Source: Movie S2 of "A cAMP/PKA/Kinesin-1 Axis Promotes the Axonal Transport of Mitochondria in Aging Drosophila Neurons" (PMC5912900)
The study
The authors image axonal transport through the translucent wing of living adult Drosophila, in bundled axons of sensory neurons, and test whether cyclic AMP signalling influences mitochondrial transport in young and aged flies.

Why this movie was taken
It tests a short drug treatment late in life. Flies 28 days after eclosion were fed for 4 days with sucrose alone (vehicle, top panel) or sucrose plus 100 µM 8-Br-cAMP, a hydrolysis-resistant cAMP analogue (bottom panel), then filmed at day 32. Genotype in both: dpr-Gal4, UAS-mito::GFP, so GFP marks the mitochondrial matrix in chemosensory neurons (shown in greyscale; bright spots and rods are mitochondria). Cell bodies lie to the left (retrograde direction), the thorax to the right (anterograde direction). Spinning disk microscopy, one frame every 2 s, 180 s in total; image width 40 µm. Movies were denoised for display.

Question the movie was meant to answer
How do mitochondria behave in the axons of aged flies given vehicle or 8-Br-cAMP, and do the two panels differ in how many move and in which direction?

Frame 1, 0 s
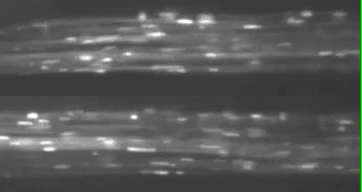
These are axons of chemosensory neurons, bundled in the wing nerve of living 32-day-old flies. Each axon is a long supply line whose mitochondria provide ATP and buffer calcium far from the cell body. In other work, axonal microtubules point their plus ends away from the soma, so kinesin-1, linked through Milton and Miro, carries mitochondria anterograde, here toward the thorax, while dynein returns them. Most axonal mitochondria are stationary at any moment, and in fly wing neurons the motile share falls with age. The experiment asks whether four days of 8-Br-cAMP, which resists phosphodiesterases and should activate cAMP effectors, probably mainly PKA, can alter that late-life transport.

At the start, both nerves are well stocked: matrix GFP marks many discrete mitochondria, from compact spots to rods up to about 3 µm long, mostly aligned with the axons, as expected for organelles confined to narrow processes. Neither nerve looks depleted or grossly beaded. Overlapping axons blur some mitochondria together, so a bright patch may be several organelles, and fainter ones may lie out of focus. Vehicle and treated axons hold broadly similar populations, with no obvious difference in content. A still frame cannot separate parked from moving mitochondria; displacement along the axons will show that.

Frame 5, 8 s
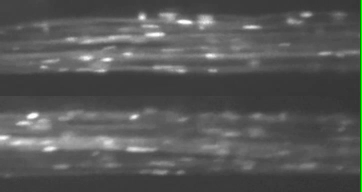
Most mitochondria in both nerves hold position, but at least one in each is already travelling toward the thorax. In the vehicle axons, a mid-bundle rod about 2.5 µm long slides out from a parked rod it overlapped and gains about 1.2 µm in the first 6 s, then halts. In the 8-Br-cAMP axons, a small spot leaves the bright group near the upper nerve edge and covers about 2 µm in 6 s (~0.35 µm/s) until it meets a parked mitochondrion. Neighbours shift by less than 0.1 µm, so these are motor-driven runs, probably by kinesin. In young fly wing axons too, only a minority of mitochondria move within 3 min, at up to about 1 µm/s [PMC4732301]. The rest form the stationary pool, probably held by anchoring or by motors that are not engaged; the movie cannot tell which.

The treated mitochondria soften and dim together at 8 s, which fits a focus shift in the living wing rather than swelling or loss of matrix GFP. One mover in each nerve shows no drug effect, but 8 s is too brief to rule one out.

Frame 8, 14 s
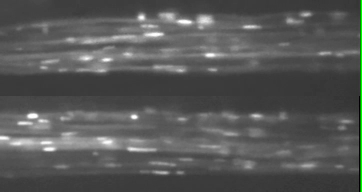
Nearly all mitochondria in both nerves stay parked. The vehicle rod that was moving toward the thorax waits until about 12 s and then sets off again, gaining about 0.5 µm by 14 s, while bright neighbours keep their spacing and share only a tiny drift of the wing. Its start-stop progress fits motors that engage intermittently, rather than a blocked axon.

In the 8-Br-cAMP nerve, rods and spots sharpen from 10 s onward at the positions where they had been blurred. This supports the earlier reading of a focus shift and argues against swelling, loss of matrix GFP or mitochondria newly arriving. The small spot that ran earlier has not come out beyond the parked mitochondrion it met, so it has probably paused there. With more organelles resolved, the treated axons also look dominated by stationary mitochondria. If cAMP signalling has increased motor recruitment, it has not set most of this pool moving at once; a more plausible effect would be a few additional runs, which 14 s is too short to count.

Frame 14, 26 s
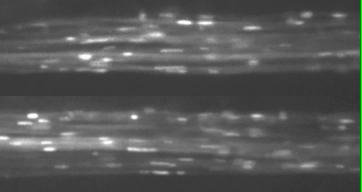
A few mitochondria travel while most stay parked. The vehicle rod picks up its run toward the thorax, gaining about 2.5 µm in 10 s until it overlaps a bright parked rod, so the apparent lengthening of that bright rod near 20 s is a passing neighbour rather than growth or fusion. In the 8-Br-cAMP axons, a hazy mitochondrion probably runs the other way: it slides about 3-4 µm toward the cell bodies, mostly after 20 s, and merges with a parked rod by 26 s. It lies out of focus, so its length and exact speed are uncertain. The first run is probably kinesin-driven and the second dynein-driven. Four days of the analogue have not mobilised the bulk of the treated pool, in which nearly every rod and spot keeps its place.

The vehicle axons also look rearranged by 26 s because the focal plane shifted between 24 and 26 s: some mitochondria sharpen while others fade in place. A rounded patch near the nerve edge resolves into a slim rod, so it was probably defocused rather than swollen. The shift hides the vehicle rod just as it overlaps its neighbour.

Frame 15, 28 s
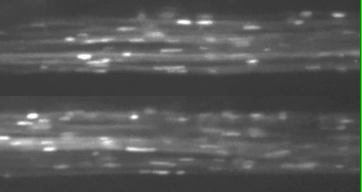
Most mitochondria in both nerves hold position over these 2 s. In the vehicle axons, the brighter rods keep their order and spacing and share an offset of only about 0.1 µm, too uniform across separate axons to be motor-driven, so the tissue itself probably moved. The focal plane is still changing: one hazy mitochondrion low in the bundle tightens into a compact rod and an indistinct cluster nearer the cell bodies resolves into a slim, slanted one, while a neighbour near the nerve edge fades in place. The rod that was travelling toward the thorax is lost against the bright mitochondrion it reached, so its run cannot be followed here.

In the 8-Br-cAMP axons the hazy retrograde traveller overlaps a parked rod and cannot be separated from it, though the cell-body end of the pair may have crept outward. The others stay put, several softening slightly. Two seconds allows a typical runner only about a micrometre, so this interval adds little to the comparison.

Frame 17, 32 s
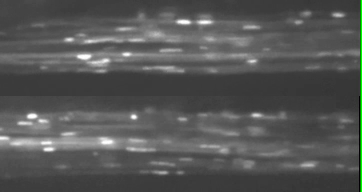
A mitochondrion in the vehicle axons runs toward the cell bodies, the first retrograde run seen in this nerve. A slim rod near the lower nerve edge slides about 1.2 µm in 4 s, advancing in both 2 s steps. An overlapping rod just below it and the other bright mitochondria shift by only about 0.1 µm, so tissue movement cannot account for it. At roughly 0.3 µm/s along the axon, this run fits active transport and is probably dynein-driven, although the motor is not labelled. Its length hardly changes, so the whole organelle is travelling rather than extending one end. Nearby in mid-bundle, a small mitochondrion pokes out from the end of a parked rod and starts to creep toward the thorax. Aged axons without the drug therefore still move cargo both ways.

In the 8-Br-cAMP axons, the mitochondrion that had merged with a parked rod emerges on its cell-body side, its front gaining almost 1 µm by 30 s and then hesitating, which confirms it was passing rather than fusing. Other hazy patches tighten where they lay as the focal plane changes. So few movers cannot compare treatments.

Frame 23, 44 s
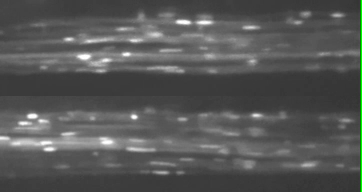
Several mitochondria in the 8-Br-cAMP axons now enter from the cell-body side and travel toward the thorax. A rod about 2-3 µm long advances its front about 4 µm in 12 s (~0.35 µm/s), nearly stalling between 38 and 40 s. Its trailing end also comes into view and moves forward, so the whole organelle is being transported. A shorter mitochondrion in mid-bundle covers nearly 4 µm from about 34 s, passing over parked rods. A small spot near the upper nerve edge, probably the one that ran at the start, sets off again at about 36 s and gains 2-3 µm. The retrograde rod gains another 1.5 µm toward the cell bodies and then parks.

In the vehicle axons, the earlier retrograde rod reached its limit at 34 s, then slid back about 0.8 µm toward the thorax by 40 s. This is a true reversal, an uncommon event in fly wing axons [PMC4732301]. The slim rod hidden since 26 s has cleared its bright neighbour and gains about 2.5 µm toward the thorax, and the small creeping mitochondrion covers about 1.7 µm before overlapping a parked rod. Both nerves thus deliver mitochondria, though more departures are visible with the analogue and most organelles stay parked.

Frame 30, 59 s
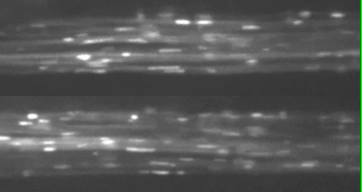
The 8-Br-cAMP axons now carry a small stream of mitochondria toward the thorax. The spot near the upper nerve edge runs about 4 µm by 55 s (~0.4 µm/s), then stops against a parked mitochondrion and shows as a small bump beside it. The long rod's trailing end creeps forward about 2 µm as it fades into a hazy patch, probably leaving the focal plane. The short rod comes out past a bright parked mitochondrion by 53 s and gains about 2.3 µm in 6 s, nearly stalling between 55 and 57 s before surging ahead. On the lower edge a faint mitochondrion enters at 49 s and covers about 3 µm, and a small spot that had been parked there starts moving beside it. Such stop-and-go progress fits intermittent kinesin engagement, and passing parked neighbours suggests those are held individually rather than by a blocked nerve. The retrograde rod stays parked.

In the vehicle axons the slim mid-bundle rod keeps travelling toward the thorax, gaining about 2.2 µm at roughly 0.15 µm/s. The contrast favours more anterograde runs with the analogue, but these are few events in one nerve each.

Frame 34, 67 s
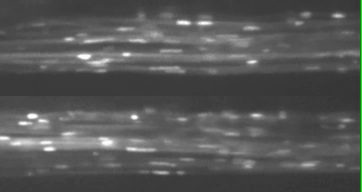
Transport now runs both ways in both nerves. In the 8-Br-cAMP axons the short rod gains almost 3 µm toward the thorax at a fairly steady 0.35 µm/s, then overlaps a bright parked pair and can no longer be separated from it. This need not be fusion, which overlap in neighbouring axons can mimic. On the lower edge the two faint mitochondria separate: one stops while the other moves about 1.5 µm ahead. The small spot near the upper edge shows on the far side of the parked mitochondrion it had met, so it has crept past. The retrograde rod, parked since about 42 s, restarts after 61 s and slides about 2 µm toward the cell bodies.

In the vehicle axons the slim rod gains another 1.7 µm toward the thorax, crossing a hazy patch without stopping. At 65 s a small spot enters from the thorax side and covers about 1 µm toward the cell bodies by 67 s. Aged axons without the analogue therefore retain both kinesin- and dynein-directed traffic, so any drug effect would be in how often runs occur rather than whether they can. Most mitochondria in both nerves stay parked.

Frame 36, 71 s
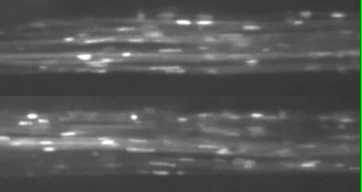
The fastest run so far appears in the vehicle axons: the small spot that entered from the thorax side races about 3.7 µm toward the cell bodies in 4 s (~0.9 µm/s), through the narrow lower mid-bundle and past parked mitochondria that do not move. It is probably dynein-driven, and its small size may keep drag low. The slim rod toward the thorax gains only about 0.5 µm, and the small mitochondrion that had overlapped a parked rod pulls out on its thorax side by about 1 µm. Aged axons without the drug can thus still move cargo at full speed.

In the 8-Br-cAMP axons the retrograde rod advances about 1.5 µm and slides over a parked organelle, which makes a bright wedge there; this is overlap rather than fusion or swelling. The lower-edge mitochondrion gains about 1.2 µm toward the thorax, and the short rod's leading end creeps out of the bright pair. Some other mitochondria sharpen or soften in place with a focus change. Both nerves are active over this interval, and it adds nothing to a treatment difference.

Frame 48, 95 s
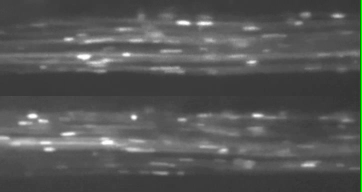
Long retrograde runs unfold in both nerves. In the 8-Br-cAMP axons the rod about 2 µm long pulls clear of the parked mitochondrion it had overlapped and travels roughly 9-10 µm toward the cell bodies (~0.4 µm/s). It keeps its length, passes parked neighbours and now overlaps a stationary rod, so the added brightness there need not be fusion. It came from the thorax side throughout, so it is not an anterograde rod that turned back. In the vehicle axons the small spot runs about 5 µm by 77 s, slows, pauses from about 85 to 93 s and restarts, covering about 8.5 µm in all. Dynein probably drives both.

Transport toward the thorax continues as well. The slim vehicle rod waits from about 75 to 85 s, then surges, gaining almost 5 µm overall. In the treated axons the lower-edge mitochondrion covers about 8 µm, the small spot near the upper edge another 3 µm before it is lost, and a faint slim rod sets off at about 87 s. Both nerves sustain both directions, which weakens any simple contrast, although more organelles move with the analogue and most stay parked.

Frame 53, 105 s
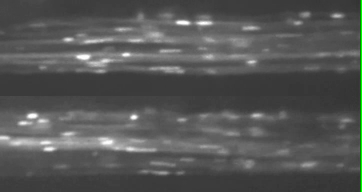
Transport toward the thorax continues in both nerves. In the 8-Br-cAMP axons a faint, slim mitochondrion speeds up after about 97 s and covers roughly 4.5 µm by 105 s, at about 0.5 µm/s once under way. It passes between parked organelles that hold position, as expected for probable kinesin-driven cargo in its own axon. On the lower edge, the long-distance runner advances about 2.4 µm and closes on a stationary neighbour. The retrograde rod moves a last micrometre by 99 s and then stalls beside the mitochondrion it overlapped.

In the vehicle axons the slim rod nearest the thorax keeps its length and advances about 1-1.5 µm in 10 s. The small spot in the lower mid-bundle resumes its run toward the cell bodies, gaining about 3 µm, mostly before 101 s. Aged axons can therefore sustain traffic both ways without the analogue. The rod's low speed could reflect fewer engaged motors or greater drag, but one pair of anterograde movers cannot show a drug effect on speed.

At 105 s several treated mitochondria dim or broaden in place while others sharpen, again fitting a focus shift.

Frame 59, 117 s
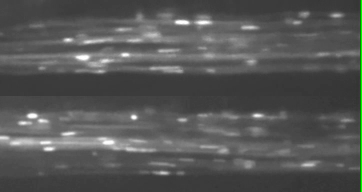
Two vehicle mitochondria travel in opposite directions. The slim rod nearest the thorax keeps going at an unchanged length, gaining about 2 µm in 12 s; at roughly 0.15 µm/s this is slow but persistent delivery, probably by kinesin working against drag or opposing motors. In the lower mid-bundle the small spot waits until about 111 s, then runs about 3 µm toward the cell bodies in 6 s (~0.5 µm/s), slipping past a parked mitochondrion.

The 8-Br-cAMP axons also stay active. The fast anterograde mitochondrion of 105 s slows, nearly pauses between 107 and 111 s and then continues, about 3 µm in all, though it grows faint. A second faint spot appears in mid-bundle and gains about 2 µm toward the thorax. On the lower edge the long-distance runner slides about 2 µm alongside a parked row, and the small spot nearer the cell bodies, still since about 60 s, sets off again and covers about 1 µm. Several slim rods sharpen where they lay, reversing the blur at 105 s. The treated nerve has more movers here, all anterograde, but they are small and faint.

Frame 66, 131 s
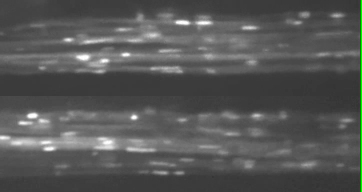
The small vehicle mitochondrion reverses direction. After its long run it gains a last 1.5 µm toward the cell bodies by about 121 s, stands for a few seconds, then returns about 2 µm toward the thorax. Dynein probably yields to kinesin on the same organelle, a switch that is uncommon in these wing axons [PMC4732301]. The slim vehicle rod nearest the thorax continues, its trailing end gaining about 2 µm in 14 s. It looks longer because it overlaps a faint parked mitochondrion ahead rather than because it has grown.

In the 8-Br-cAMP axons, the faint anterograde mitochondrion from 105 s covers another 5 µm, a second faint one fades after about 3 µm more, and the spot on the lower edge gains about 2 µm before stopping. The stalled retrograde rod restarts with a 2 µm hop between 121 and 125 s, leaving the bright rod dimmer and ending beneath a parked mitochondrion. A separate faint mitochondrion probably slides about 3.5 µm toward the cell bodies by 129 s.

The late dimming of several treated rods where they lie fits defocus. Transport remains bidirectional in both nerves, and most mitochondria stay parked.

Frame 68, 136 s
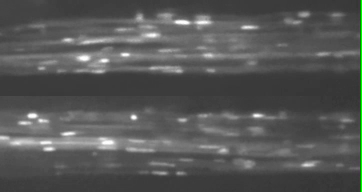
Mitochondria in both nerves mostly hold still over these 4-5 s, with only short creeps. The slow vehicle rod nearest the thorax shows no clear advance, although its earlier ~0.15 µm/s would have carried it about 0.7 µm, so it has probably paused beside the fainter mitochondrion ahead of it. The small vehicle spot that reversed adds about 0.5 µm toward the thorax and slows.

In the 8-Br-cAMP axons, the slim faint mitochondrion near the upper edge gains about 1 µm toward the thorax, and the faint retrograde one in mid-bundle has turned and drifts about 0.5 µm back the same way. The small mitochondrion at the front of the lower-edge row edges a few tenths of a micrometre forward, too little to call a run.

In both nerves, hazy mitochondria tighten into rods where they lay while others fade or broaden, again suggesting focus shifts. This shared slowing adds no evidence for a treatment difference.

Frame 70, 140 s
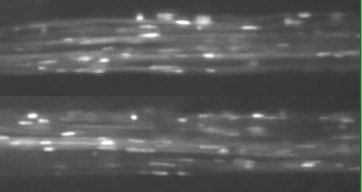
The quiet spell continues in both nerves: over these 4 s I can follow no mitochondrion making more than a half-micrometre creep. In the vehicle axons, the small spot that reversed has stopped. The slow rod nearest the thorax blurs together with the fainter mitochondrion ahead of it, so whether it is still halted cannot be judged.

Several vehicle mitochondria toward the cell bodies dim and soften where they lie between 138 and 140 s, while others nearby sharpen. This abrupt, mixed change fits a focus shift rather than loss of matrix GFP, swelling or departures.

In the 8-Br-cAMP axons, the front mitochondrion of the lower-edge row and the slim one near the upper edge each gain about 0.4 µm toward the thorax, and a mid-bundle mitochondrion creeps about as far in the same direction. These slow advances suggest motors that are engaged but barely progressing. The analogue has not kept transport at a constant pace, and most mitochondria remain parked.

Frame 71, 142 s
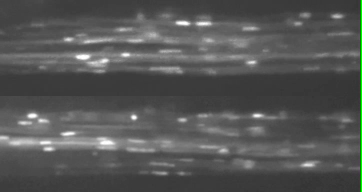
Mitochondria in both nerves show no convincing run over these 2 s. The vehicle axons look reorganised because the focal plane jumped to a different depth in the bundle. Bright rods in several separate axons dim together, while a broad patch near the upper edge and another closer to the thorax tighten into slim rods where they lay. Those patches were therefore probably defocused rods, not swollen or clustered organelles. Even a fast mover would cover only about 1-2 µm in this time, so so many simultaneous changes cannot be departures and arrivals.

The slow vehicle rod nearest the thorax sharpens with the jump and now overlaps the parked mitochondrion ahead of it. Its trailing end lies about 1 µm beyond its place at 136 s, so it crept on while it was out of focus and its halt was brief.

The 8-Br-cAMP mitochondria keep their focus and positions, and the front organelle of the lower-edge row makes no clear advance. This steadier view supports a genuine slow spell in the treated nerve.

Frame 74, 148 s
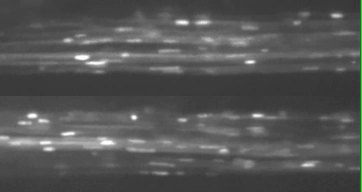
The lull breaks in the 8-Br-cAMP axons, where mitochondria move in both directions. On the lower edge, the long-distance runner separates from the front of the parked row and covers about 2.5 µm toward the thorax in 6 s (~0.4 µm/s), leaving a compact companion in place. It had reached this row from the cell-body side, so the two organelles were overlapping rather than one that divided. In mid-bundle, the retrograde rod beneath the bright parked mitochondrion slides about 1.5 µm toward the cell bodies at unchanged length. A spot farther along and the slim mitochondrion near the upper edge each gain about 1.5-2 µm toward the thorax. These runs probably use kinesin and dynein according to direction.

The vehicle axons are not silent: the slim rod nearest the thorax moves on by nearly 1 µm and begins to leave the field, while the rest stay parked. A slanted cluster tightens into a slim rod and a hazy patch resolves into rods where they lay, again fitting refocusing. The analogue-treated nerve is busier here, but not in one direction only.

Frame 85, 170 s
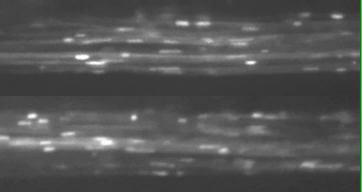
Mitochondria in the 8-Br-cAMP axons keep making individual runs, while the vehicle nerve falls quiet. In the treated mid-bundle, the faint mitochondrion that had turned and paused sets off toward the cell bodies at about 150 s. It crosses a stationary rod, bridges the gap beyond it at 162 s and by 170 s overlaps the bright pair ahead, a run of about 7 µm (~0.35 µm/s), probably by dynein, ending in overlap rather than necessarily fusion. On the lower edge, the long-distance runner covers another 4 µm toward the thorax, slowing toward 170 s, and the small spot behind it also gains about 4 µm. A mid-bundle spot adds about 3.5 µm in the same direction before meeting a parked mitochondrion.

At about 166 s a rod roughly 3 µm long enters from the thorax side, and by 170 s it lies behind a bright lower-edge mitochondrion, so it is a new retrograde mover.

The slim vehicle rod leaves the field toward the thorax by about 156 s. The remaining vehicle mitochondria hold their spacing in fairly steady focus, so this is probably a genuine lull. The contrast is one of run frequency, not a single favoured direction.

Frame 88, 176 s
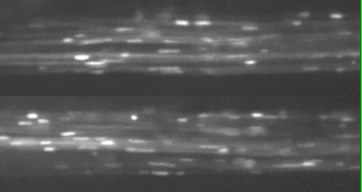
Two mitochondria in the 8-Br-cAMP axons are running toward the cell bodies. In mid-bundle, a slim rod slides out from beside the bright pair it had overlapped. Its front gains about 2 µm by 176 s, including nearly 1 µm in one 2 s step, while a short companion and the bright parked rod stay behind. The overlap was therefore not lasting fusion, and this is the retrograde mover of 150-170 s continuing.

On the lower edge, the long rod that entered from the thorax side now extends from the cell-body side of the bright mitochondrion, so it has passed it, covering roughly 4 µm at about 0.7 µm/s. The nerve briefly defocused at 172 s, so the crossing itself is hidden. Both runs are probably dynein-driven. The small lower-edge spot nearer the cell bodies, which had been travelling toward the thorax, turns and slips back about 1 µm.

Vehicle mitochondria share only a tiny drift and stay parked. The treated nerve remains the busier one, but its latest runs are retrograde, which argues against a purely anterograde effect.

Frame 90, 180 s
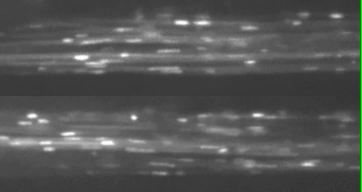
Both retrograde runs in the 8-Br-cAMP axons continue to the end of the recording. The lower-edge rod moves clear of the bright parked mitochondrion, its trailing end gaining about 2.7 µm in 4 s (~0.7 µm/s) until its front merges with a hazy patch. The slim mid-bundle rod advances about 1 µm by 178 s and then stops beneath a bright neighbour, another stop-and-go run. Nearer the upper edge, a slanted mitochondrion brightens and lengthens toward the cell bodies by about 1-2 µm, probably a third retrograde mover sliding over it. All are probably dynein-driven, while neighbouring organelles hold position.

Vehicle mitochondria keep their spacing; one slanted rod dims in place, probably from defocus, and none makes a run.

Over 180 s, most mitochondria in both nerves stayed parked. The treated axons showed about a dozen movers, more of them anterograde than retrograde, against four in vehicle axons, including one long slow delivery toward the thorax and one long, fast retrograde run. That fits cAMP signalling, perhaps through PKA, helping aged mitochondria engage their motors more often, but focus shifts and one nerve per treatment leave the effect unproven here, and the effector untested.

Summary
Chemosensory axons keep most of their mitochondria parked and move a few at a time, probably with kinesin toward the thorax and dynein toward the cell bodies. Across 180 s, most mitochondria in both aged nerves held position. The vehicle nerve shows this well: its mitochondria at 0 and 140 s match closely, as do those at 32, 95 and 180 s, because the focus alternated between two depths of the bundle.

Vehicle axons carried one slim rod about 27 µm toward the thorax from the start until it left the field at about 156 s (~0.17 µm/s including pauses). A small spot ran about 22 µm toward the cell bodies (65-121 s, up to 0.9 µm/s) and then reversed. Two others moved only a few micrometres, one of them a retrograde hop that slid back (28-40 s). In the 8-Br-cAMP axons movers were present from the first seconds, and many entered from 32 s on. One crossed about 28 µm toward the thorax (49-180 s), and a retrograde rod covered about 25 µm in stages (14-150 s). Two or three retrograde runs closed the recording (150-180 s). Movers passed parked neighbours, so stationary organelles are probably held individually.

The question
The movie answers this partly. In both nerves most mitochondria were stationary. I followed four movers in vehicle axons, two anterograde and two retrograde, against eleven or twelve in 8-Br-cAMP axons, about eight anterograde and three or four retrograde. Both directions are thus more frequent in the treated nerve. Anterograde movers predominate there, as they do in young untreated wing axons [PMC4732301], so the clearest difference is in how often mitochondria travel, not in a switch of direction.

The counts are approximate: faint tracks break, and vehicle focus jumps (26, 142 s) could hide movers. One nerve per treatment cannot establish a drug effect or its effector.

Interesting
Runs often paused beside or over a parked mitochondrion (55-63, 95-121, 125-142 s). These could be docking sites, transient contacts that exchange matrix contents, or simply overlap between axons. Confidence is low; photoactivating matrix GFP in one organelle in sparsely labelled axons would distinguish them.

Speeds differed widely within a single untreated nerve: the slim vehicle rod crept at about 0.17 µm/s while a small vehicle spot reached 0.9 µm/s, as fast as any treated runner. Size, axon calibre or the number and direction of engaged motors could explain this. I am fairly sure of the speeds but not the cause; tracking many runs with partial kinesin or dynein knockdown would test it.

A few mitochondria turned round in both nerves (34, 123, 131 and 172 s), although reversals are described as rare in young wing axons [PMC4732301]. Age or closely balanced opposing motors could favour them, but the cases are few and some tracks are faint. Counting reversals in young and aged flies with the same tracking would settle it.

